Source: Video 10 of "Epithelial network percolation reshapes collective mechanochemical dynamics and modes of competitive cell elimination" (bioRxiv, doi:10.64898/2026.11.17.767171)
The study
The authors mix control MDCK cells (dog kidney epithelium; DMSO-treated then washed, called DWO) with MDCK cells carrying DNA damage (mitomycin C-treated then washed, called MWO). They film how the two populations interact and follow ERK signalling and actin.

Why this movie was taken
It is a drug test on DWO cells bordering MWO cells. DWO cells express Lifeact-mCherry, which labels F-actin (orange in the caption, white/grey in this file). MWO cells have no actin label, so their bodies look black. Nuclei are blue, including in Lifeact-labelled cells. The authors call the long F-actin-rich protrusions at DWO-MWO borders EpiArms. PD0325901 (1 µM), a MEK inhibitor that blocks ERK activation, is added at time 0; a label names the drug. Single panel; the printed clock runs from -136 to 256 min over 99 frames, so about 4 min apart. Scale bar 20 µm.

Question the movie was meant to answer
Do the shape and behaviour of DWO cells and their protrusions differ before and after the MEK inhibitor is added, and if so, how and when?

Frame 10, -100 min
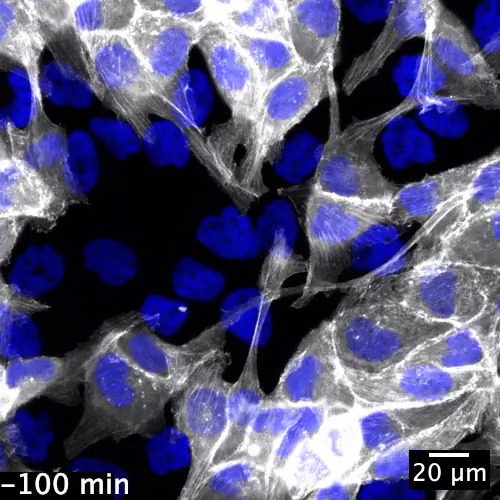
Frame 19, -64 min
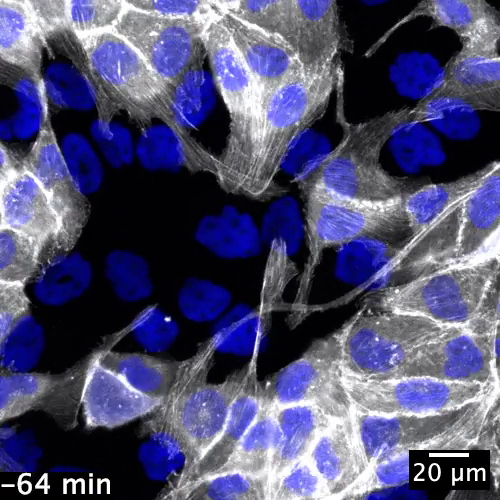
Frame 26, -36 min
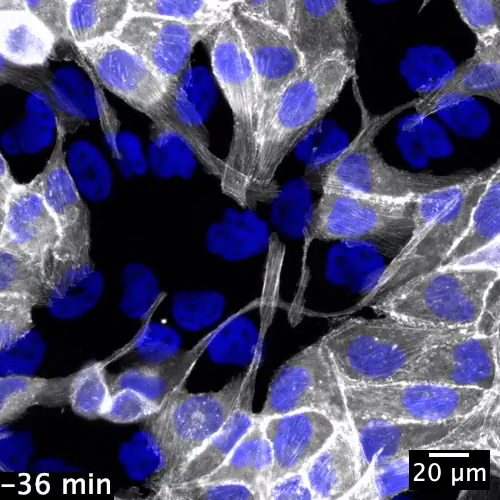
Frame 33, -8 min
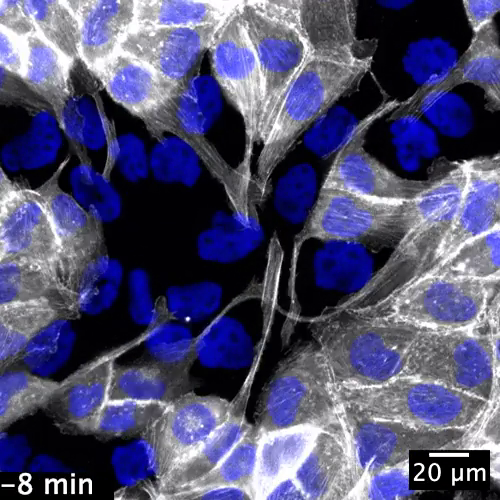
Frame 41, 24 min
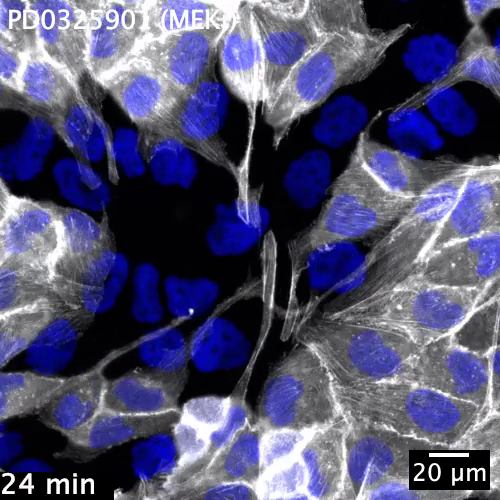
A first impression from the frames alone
EpiArms can form when a broad lamella narrows, not only by growth from a tip. A wide sheet loses its flanks and leaves a slender bundled arm over an MWO nucleus (about -88 to -72 min). The upper group's broad fibre-rich front narrows to a square tip, then to tapering arms, and finally to one straight bundle by 24 min. Repeats in separate groups suggest a general route: sheet collapse around a retained adhesion with lengthwise actin bundling. This would make an arm a record of earlier lamellipodial exploration. The shape sequence is seen; adhesion and tension are inferred.

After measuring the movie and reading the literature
Broad cell edges narrow into thin arms
Where healthy kidney cells border DNA-damaged cells, five wide actin-rich regions in one movie narrowed to thin arms, but only one narrowed without its tip moving forward, and that one was the head of an arm that already existed.

Control MDCK cells bordering DNA-damaged cells carry long actin-rich processes, the EpiArms. The first reader proposed that arms can arise when a broad lamella collapses around a retained adhesion, and that this is a general route.

Against the general claim first. I followed five narrowing events. In four the tip also moves forward: about 13 µm lower left, 14 µm in the upper group before it stalls, 18 µm on the right, 26 µm upper left. The fifth, the spread head of the central arm, narrows with its tip nearly still, moving inward about 3 µm, but that arm was already there at frame 1. So none of five shows a new arm made by narrowing alone. The adhesion, tension and bundling parts need markers or cutting and are untested.

What is seen is still real. The central head goes from about 21 to 8 µm between frames 17 and 23 at all thresholds. The upper group's front goes from 32-36 µm to a 3 µm arm by frame 37, and its last step, frames 31-41, has a still tip. Much of that fall is two lamellae parting along a cleft, one becoming the arm and the other withdrawing. The right arm's narrowing depends on threshold, the lower-left width could not be measured reliably, and the upper-left one was judged by eye. The lower-left arm also lengthens by root retreat as an adjacent cell rounds for division. In the upper group, division comes some 100 min after narrowing.

Actin intensity gives a mixed answer. It falls about 44% across the central head, only 15-25% nearer the shaft, and rises in the shaft. Loss and gathering are not separable here.

Other movies are mixed too. In Video 8 a column thins about threefold after its tip has arrived, having first narrowed while advancing, and its base later widens again. In Video 13 a foot persists while the body withdraws, mostly after TPA. In Video 9 a narrowing spike is lost.

Four narrowings precede the MEK inhibitor and the fifth begins before it, so the drug is not the trigger.

Figures 5, S5 and S6 and the EpiArm text report arm length and extension-retraction, not this conversion. The nearest result I opened is growth-cone fold collapse, where a fan is lost around a fixed centre. What remains new is the epithelial setting, so I score it low.

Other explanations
(a) Tip growth as the main route: fits E and much of A, C and early B; it does not explain D (about 20% as the main account).
(b) Mitotic rounding drawing out retraction fibres: A's root retreats 8.7 µm as an adjacent cell rounds (frames 17-19), though flank loss is visible by frames 15-17. B's cell rounds only at frames 67-68. Contributor in 1 of 5.
(c) Parting of two adjoining or overlapping lamellae: seen in B (frames 30-31) and explains much of its width fall; D also loses a side link to the right arm during its narrowing.
(d) Narrowing as the start of retraction: 1 spike in Video 9.
(e) Parts of a sheet leaving focus or passing under an MWO cell: not excluded.
(f) Drift, repeated frames, saturation: rejected.

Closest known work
PMC3705140 (opened), nearest: Lifeact imaging of growth cones; in 'fold collapse' the attached centre stays while the fan-shaped lamellipodium is lost and actin bundles move laterally and fold. Same: fan loss around a fixed part. Differs: neuron-like cell, and the result is a pause. What is left as new is only the setting: the shape change at epithelial borders with damaged cells.
PMC7407199 (opened): fibroblasts lacking Nckap1 have shapes resembling collapsed protrusions and a thin pseudopod with tip adhesion proteins. Differs: genetic loss, no epithelium.
PMC13522565 (opened): zebrafish epithelial arms pushing apoptotic cells; the passages read do not describe sheet narrowing.
PMC4910015 (search abstract only): edge retraction and retraction fibres in mitotic rounding. PMC4167701 (search abstract only): filopodia adhesion maturation with lamellipodial advance and retraction.

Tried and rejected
Drift, repeated frames and saturation as causes: rejected. Case A perpendicular width: unstable, not used as evidence. Case C at threshold 60: no consistent trend; after frame 21 clipped by the window. First case B script picked the wrong lamella (frames 31-39); redone with all runs. Mitosis as a general cause: rejected by B. Uniform loss of flank actin: not upheld, since D gains signal in its shaft. Automatic D tip readings near frames 37-41 run into the upper arm and are ignored.

